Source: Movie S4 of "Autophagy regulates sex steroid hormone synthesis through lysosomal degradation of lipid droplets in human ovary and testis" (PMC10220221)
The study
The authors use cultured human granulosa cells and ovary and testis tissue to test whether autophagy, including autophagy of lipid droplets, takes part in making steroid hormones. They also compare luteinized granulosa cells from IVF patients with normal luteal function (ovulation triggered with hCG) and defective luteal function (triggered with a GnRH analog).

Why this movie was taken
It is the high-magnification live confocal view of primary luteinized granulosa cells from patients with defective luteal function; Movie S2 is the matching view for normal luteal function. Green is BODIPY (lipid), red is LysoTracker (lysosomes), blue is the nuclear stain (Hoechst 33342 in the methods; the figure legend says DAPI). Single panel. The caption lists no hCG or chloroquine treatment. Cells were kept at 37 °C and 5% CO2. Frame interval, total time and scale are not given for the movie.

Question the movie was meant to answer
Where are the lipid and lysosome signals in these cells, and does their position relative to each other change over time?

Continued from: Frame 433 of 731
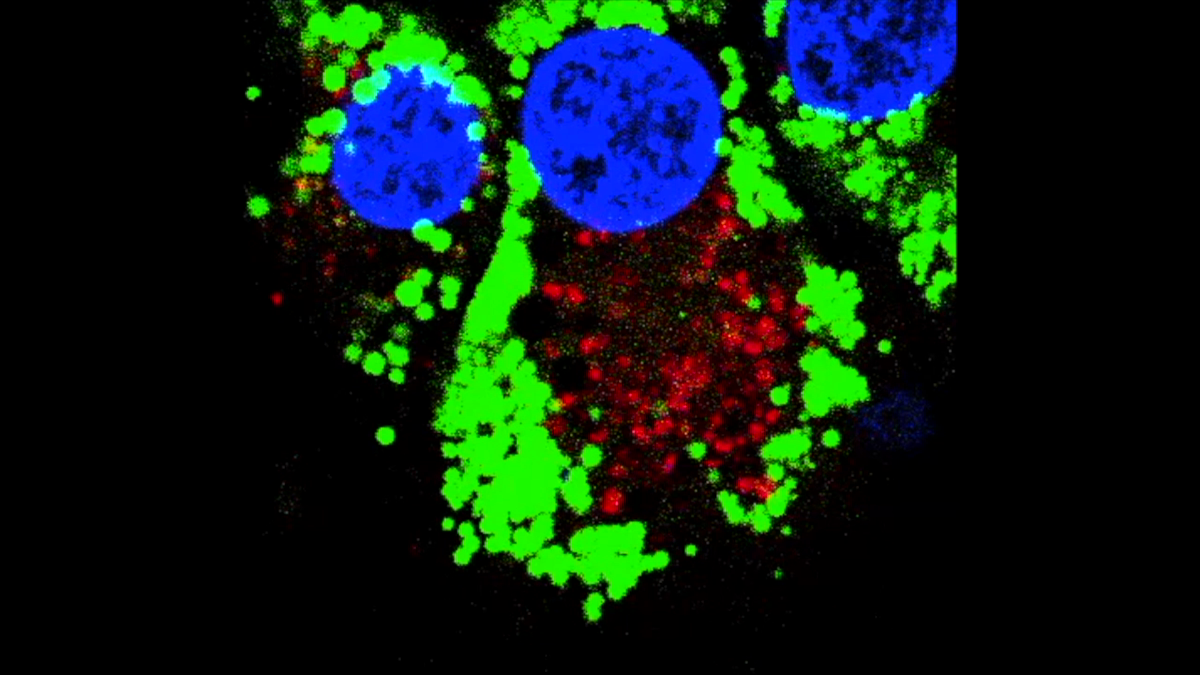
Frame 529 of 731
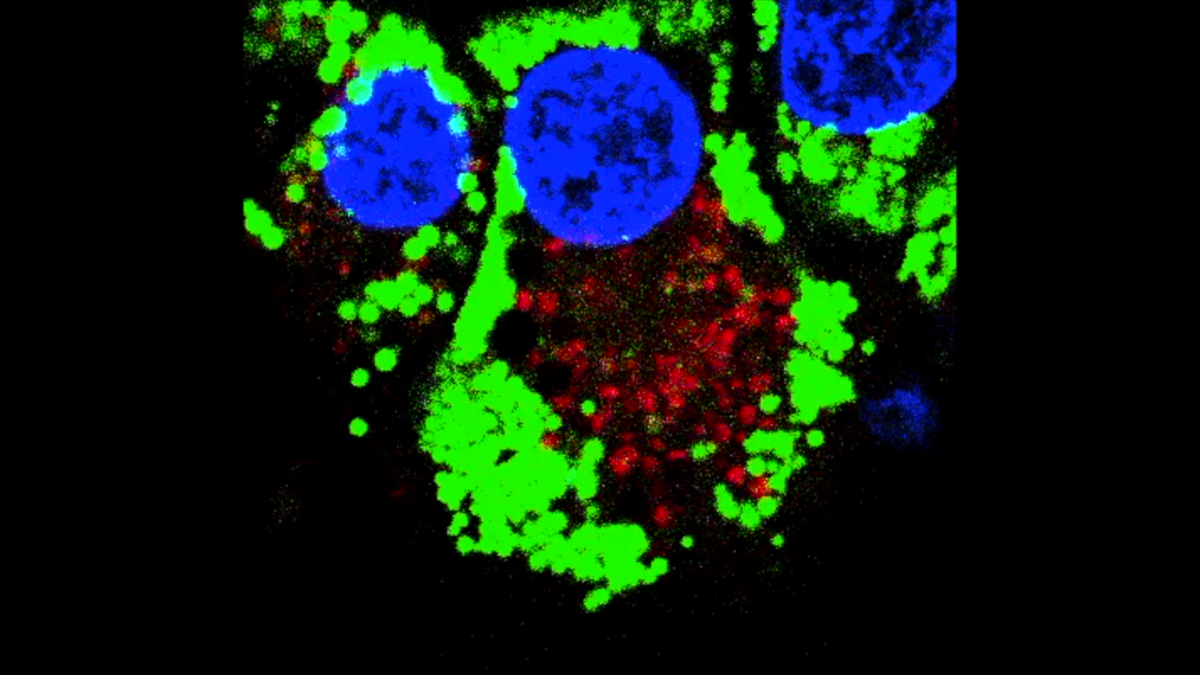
The central cell now does most of the moving: over eight minutes its nucleus slides about 1.3 µm obliquely, toward its lysosome territory and equally toward the small neighbour, drawing along nearby lysosomes and the round, unstained vacuole-like spaces beside the flanking cluster, of which three can be made out. Its outer and lowest droplet clusters shift less, and the small neighbour's nucleus moves less than half as far. This change of leader again favours separate cell repositioning over uniform drift, but the outlying Hoechst patch keeps strengthening, so depth is probably still changing. The droplet pair I thought might be carried by the small nucleus has separated from its edge, which argues against firm attachment.

The upper droplet among the central lysosomes, compact until now, progressively dims into BODIPY speckles mixed with LysoTracker signal, and other mixed puncta appear nearby. This is the best lipophagy candidate so far, although no engulfment is visible and defocus or overlap could look the same. A lysosome also meets the cluster beside the outer nuclear edge, with overlap at the contact lasting several steps. Neighbouring large clusters persist, so any turnover is local.

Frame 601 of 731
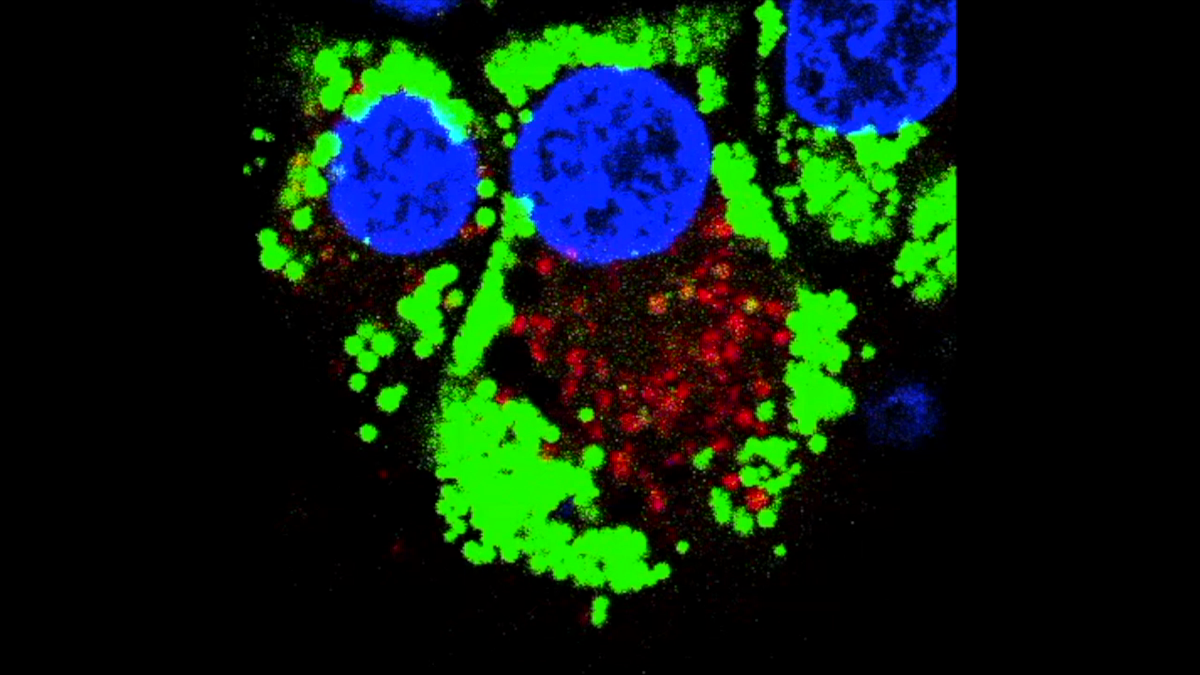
The two neighbouring cells are moving together again. Both the small and central nuclei slide just over 1 µm toward the central lysosome territory in six minutes, and another nucleus enters behind them. The lowest droplet clusters, the outlying Hoechst patch and the right-hand nucleus's lower edge barely move, so the cytoplasm is probably being compressed or reshaped rather than carried by stage drift.

The small cell's lower droplets rearrange most. A loose group spread across the cell links into a chain, then folds into an upright cluster alongside the flanking store, with a few droplets left in a separate group. Round outlines persist where resolved, so this looks like regrouping, not fusion.

The central cell's mixed puncta persist. The former upper droplet sharpens again into one compact spot, and its BODIPY signal recovers somewhat while its LysoTracker signal rises. A droplet inside or against a lysosome would look like this, but its lipid is not visibly being used up, and engulfment remains unseen. Mixed signal also strengthens at the small cell's outer flank. The lysosome held among the outer droplets appears larger and brighter, yet its neighbours and the lower lone droplet remain, so prolonged contact still brings no visible depletion.

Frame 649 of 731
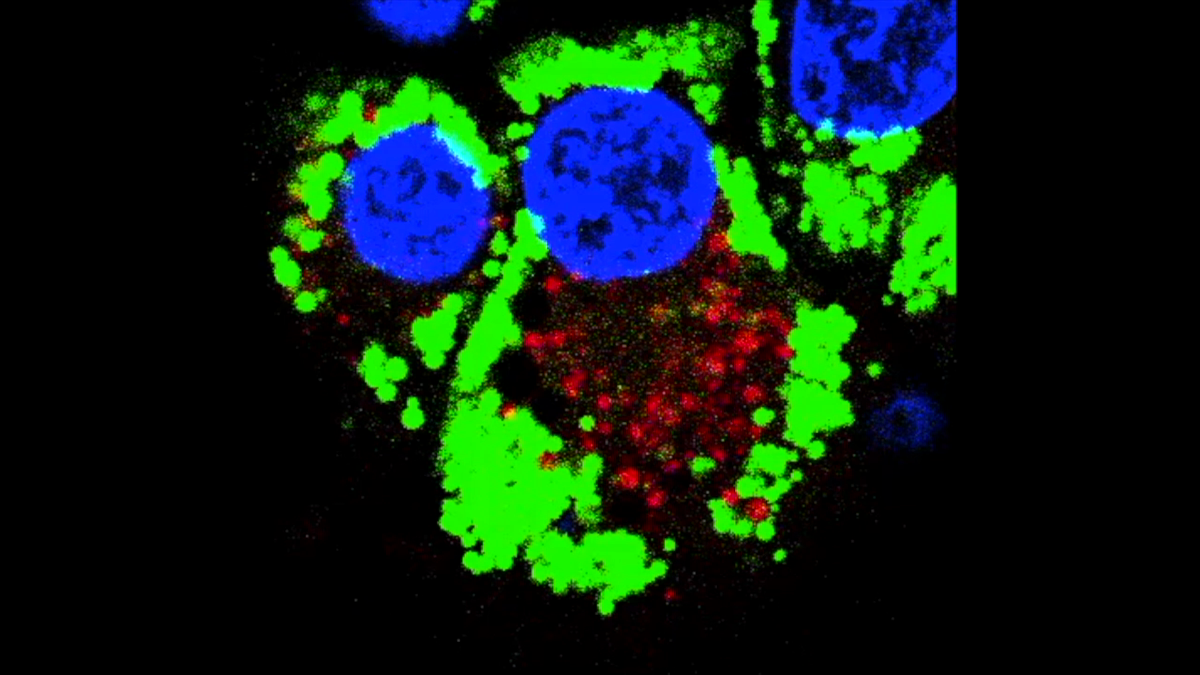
The nuclei keep pressing toward the central lysosome territory. The small neighbour's nucleus again leads, travelling about 1.7 µm in four minutes, nearly twice as far as the central one, its droplet cap moving with it, while the lowest stores and the right-hand nucleus's lower edge lag. The three vacuole-like spaces follow the central nucleus. The small cell's lower droplets crowd closer, as expected if its cytoplasm is being compressed; force itself is not visible.

The individual lipophagy candidates weaken. In the central cell, the former upper droplet fades to its faintest mixed speckle yet, and puncta nearest the nucleus also blur. They may be degrading lipid, but loss of focus is at least as likely. Across the territory as a whole, BODIPY signal over LysoTracker-positive organelles does not fall and if anything rises slightly, with BODIPY between them rising too, which fits dye or diffuse lipid spreading better than lysosomes finishing a meal. Mixed signal at the small cell's outer flank recedes, and a mixed punctum beside its lower cluster gives way to bright BODIPY signal, the opposite of progressive digestion.

At the largest store's upper edge, a lysosome now overlaps the droplets. That store, the lower lone droplet and the lysosome held among the outer droplets all persist, so contact still brings no visible depletion.

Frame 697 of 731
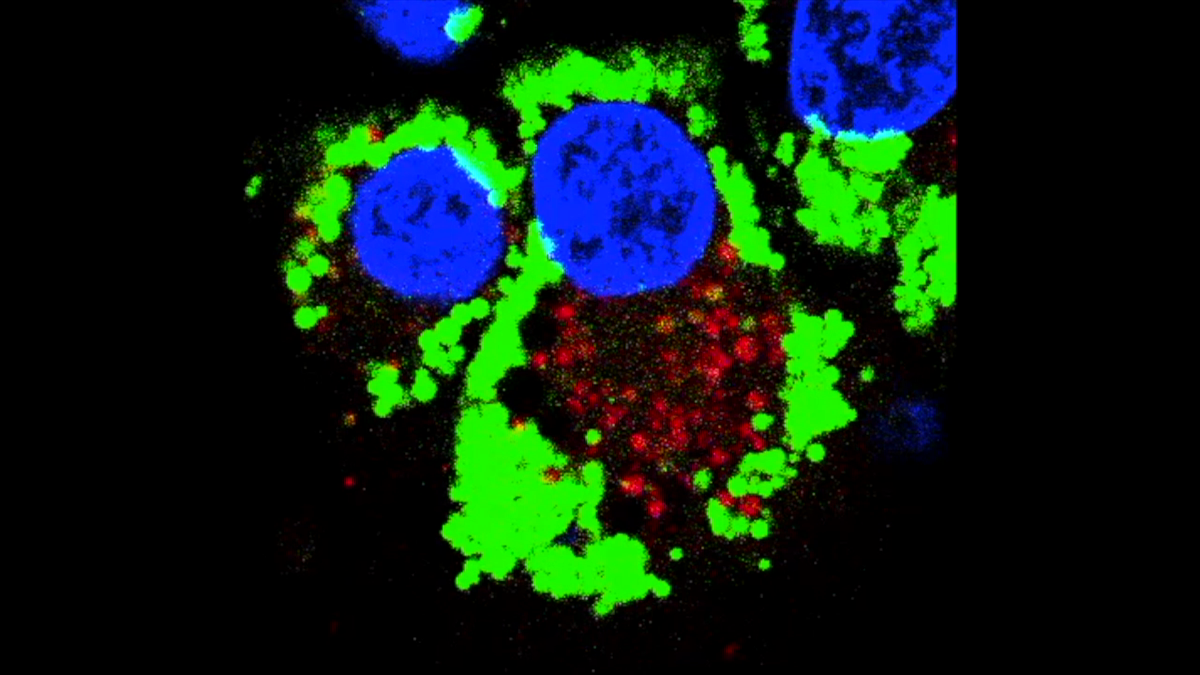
The cells keep pressing toward the central lysosome territory, and the small neighbour still leads: its nucleus advances about 1.4 µm in four minutes, roughly one and a half times as far as the central one. The central nucleus narrows meanwhile by about 6% across, as it might if squeezed between the flanking lipid and its neighbours, or if cut nearer its edge. The vacuole-like spaces follow it, while the lowest lipid stores and right-hand nucleus's lower edge stay nearly fixed, so the cytoplasm between is probably still shortening. Focus is changing too, because the outlying Hoechst patch fades.

In the small cell, the nucleus nears its lower droplets. Their compact cluster opens into a chain reaching toward the nuclear edge, and the lone droplet below joins the others. Round outlines persist, again favouring regrouping over fusion.

Mixed LysoTracker/BODIPY puncta become distinct again near the central nucleus, and the former upper droplet returns as a compact BODIPY spot while its LysoTracker signal falls. If these are the same organelles, the previous dimming was defocus or a passing overlap rather than finished degradation, and this droplet is no longer a good lipophagy candidate. Two lysosomes remain against the largest store, and another among the outer droplets, without visible depletion, so prolonged contact still does not demonstrate lipophagy.

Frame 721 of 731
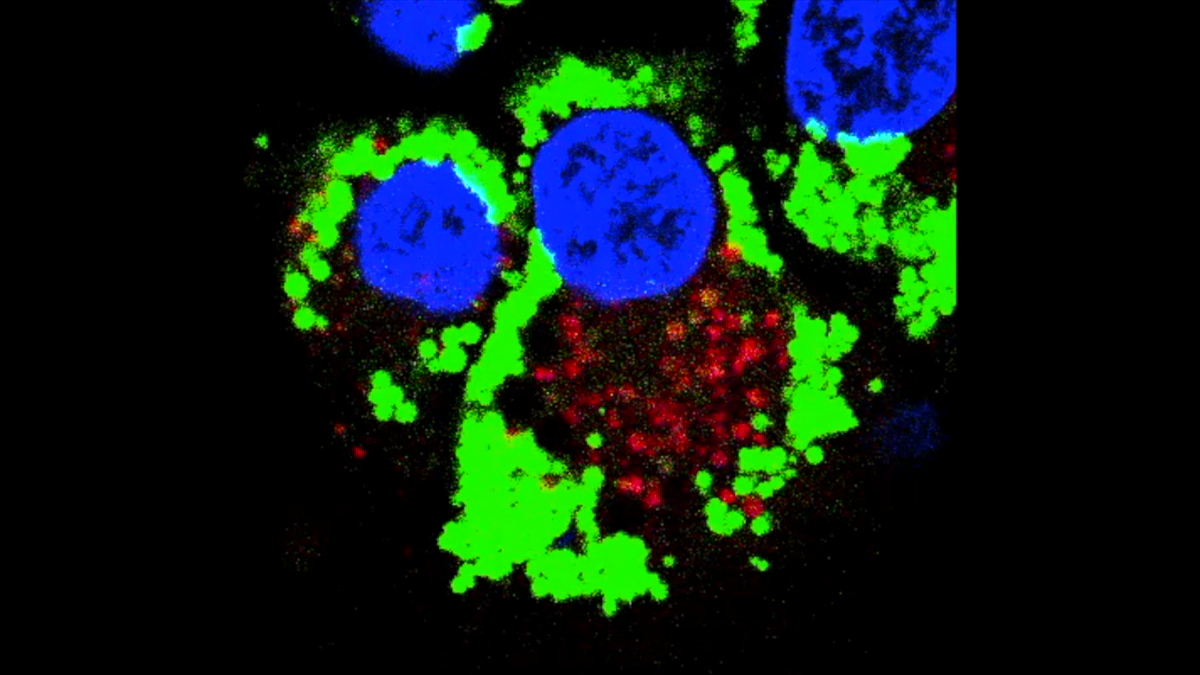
The cells are still being reshaped, with the small neighbour still leading: its nucleus moves toward its lower droplets about one and a half times as far as the central nucleus, while the largest store barely moves. The small nucleus loses about 6% of its section and its leading edge becomes less rounded, and the central nucleus stays narrowed. They could be deforming in crowded cytoplasm, or the section could be cutting them nearer their edges; a faint LysoTracker spot over the small nucleus suggests depth matters.

In the small cell, the droplet chain that had reached toward the nucleus breaks up, then its droplets gather into a compact group just ahead of the nuclear edge. Their round outlines favour regrouping over fusion. The central cell's lipid cap thins and a hollow opens in it beside the nucleus, so the cap is lagging or leaving focus.

Mixed LysoTracker/BODIPY puncta persist near the central nucleus, favouring stable lipid-bearing lysosomes or lipofuscin. The former upper droplet brightens further as a compact BODIPY spot with little LysoTracker signal, so it has survived its close association with lysosomes. Lysosomes still touch droplets at the largest store, the outer cluster and the tip beside the central nucleus, without visible engulfment or depletion. At the end, the compartments remain mostly separate, with local, shifting contacts; lipophagy is neither shown nor excluded.

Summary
Luteinized granulosa cells store cholesteryl ester in lipid droplets, from which cytosolic lipases or, by lipophagy, lysosomes can free cholesterol for progesterone synthesis. This movie is an enlarged part of Movie S3, whose clock shows 61 images a minute apart, so it covers one hour; each image is held for 12 file frames. By S3's scale bar the central nucleus is about 11 µm across.

At frame 1, the central cell kept LysoTracker-positive organelles in a territory beside its nucleus, bordered by BODIPY-positive droplet clusters; the small neighbour mixed the two more. Until about frame 205 (17 min) the small nucleus slid away from its lysosome-rich pole, where droplets gathered, though focus also changed. It then reversed, sliding under droplets that hardly moved. Until about frame 433 (36 min) the small and central nuclei moved away from the central lysosome territory, the small one farther, while the lipid stores lagged; from about frame 529 (44 min) to the end both moved back. Part of the motion is shared by the whole field, and in S3 a nucleus in a separate cell swings the same way at the same time, so cell repositioning is likely but a common mechanical or focal cause is not excluded. The small cell's droplets regrouped without visible fusion.

One droplet among the lysosomes dimmed into mixed speckle from about frame 481, was faintest at 649, and returned as a compact droplet by 697–721, which weakens it as a lipophagy candidate. Large stores persisted throughout.

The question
The movie partly answers it. Position is clear in the central cell: lysosomes occupy one territory and most lipid surrounds it or the nucleus (frames 1, 157, 337, 601, 721). The small neighbour has closer mixing at its nuclear pole (frame 157).

Their relative position changes locally: lysosomes come to lie among the outer droplets and against the largest store (frames 601, 721), and mixed puncta appear near the central nucleus. BODIPY signal over the central lysosomes rises slowly through the hour, but so does the signal between them, so most of the rise need not be lysosomal. The overall separation remains.

Movies S1 and S2, from normal luteal function, look different: there many lysosomes carry BODIPY signal. Away from bright droplets, about 4% of LysoTracker-positive area in S1 also carries BODIPY at the start and 28% at the end, against 3% and 11% in S3. In S1 this clearly exceeds the signal beside the lysosomes; in S3 it hardly does. The authors report defective delivery of droplets into lysosomes in such patients (PMC12005428), and this fits. But these are single fields with unknown dye loading and display settings.

Function is unresolved. Focal change, BODIPY saturation and single-plane overlap prevent contact from being equated with lipophagy.

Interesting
1. Unstained, round, vacuole-like spaces, the largest about 2 µm across, lie beside the largest store: one is already visible at frame 1, about two at 337 and at least three from 433 on. They could be swollen endosomes, macropinosomes or a response to light. Their presence is fairly sure, their increase less so because focus and the brightness of the surrounding cytoplasm change. Dextran uptake, Rab5/Rab7 markers and low-light controls would test this.

2. Lipid caps hug the nuclei, and the small nucleus looks flattened or angular beneath its cap at frames 601 and 721; the central nucleus narrows over the last minutes. Droplets may indent the nucleus, perhaps altering its mechanics. Confidence is moderate to low, since overlap in depth could mimic this. Z-stacks with a lamin marker, before and after droplet depletion, would help.

3. Hoechst signal is several times brighter by frame 157 than at frame 1 and goes on rising until it saturates in the small nucleus. It also rises in S2, so it is not special to defective luteal function. Continued dye loading is likeliest; focus, gain or chromatin change could contribute. Pre-equilibrated dye, a tagged histone and a viability marker would separate these and reveal phototoxicity.

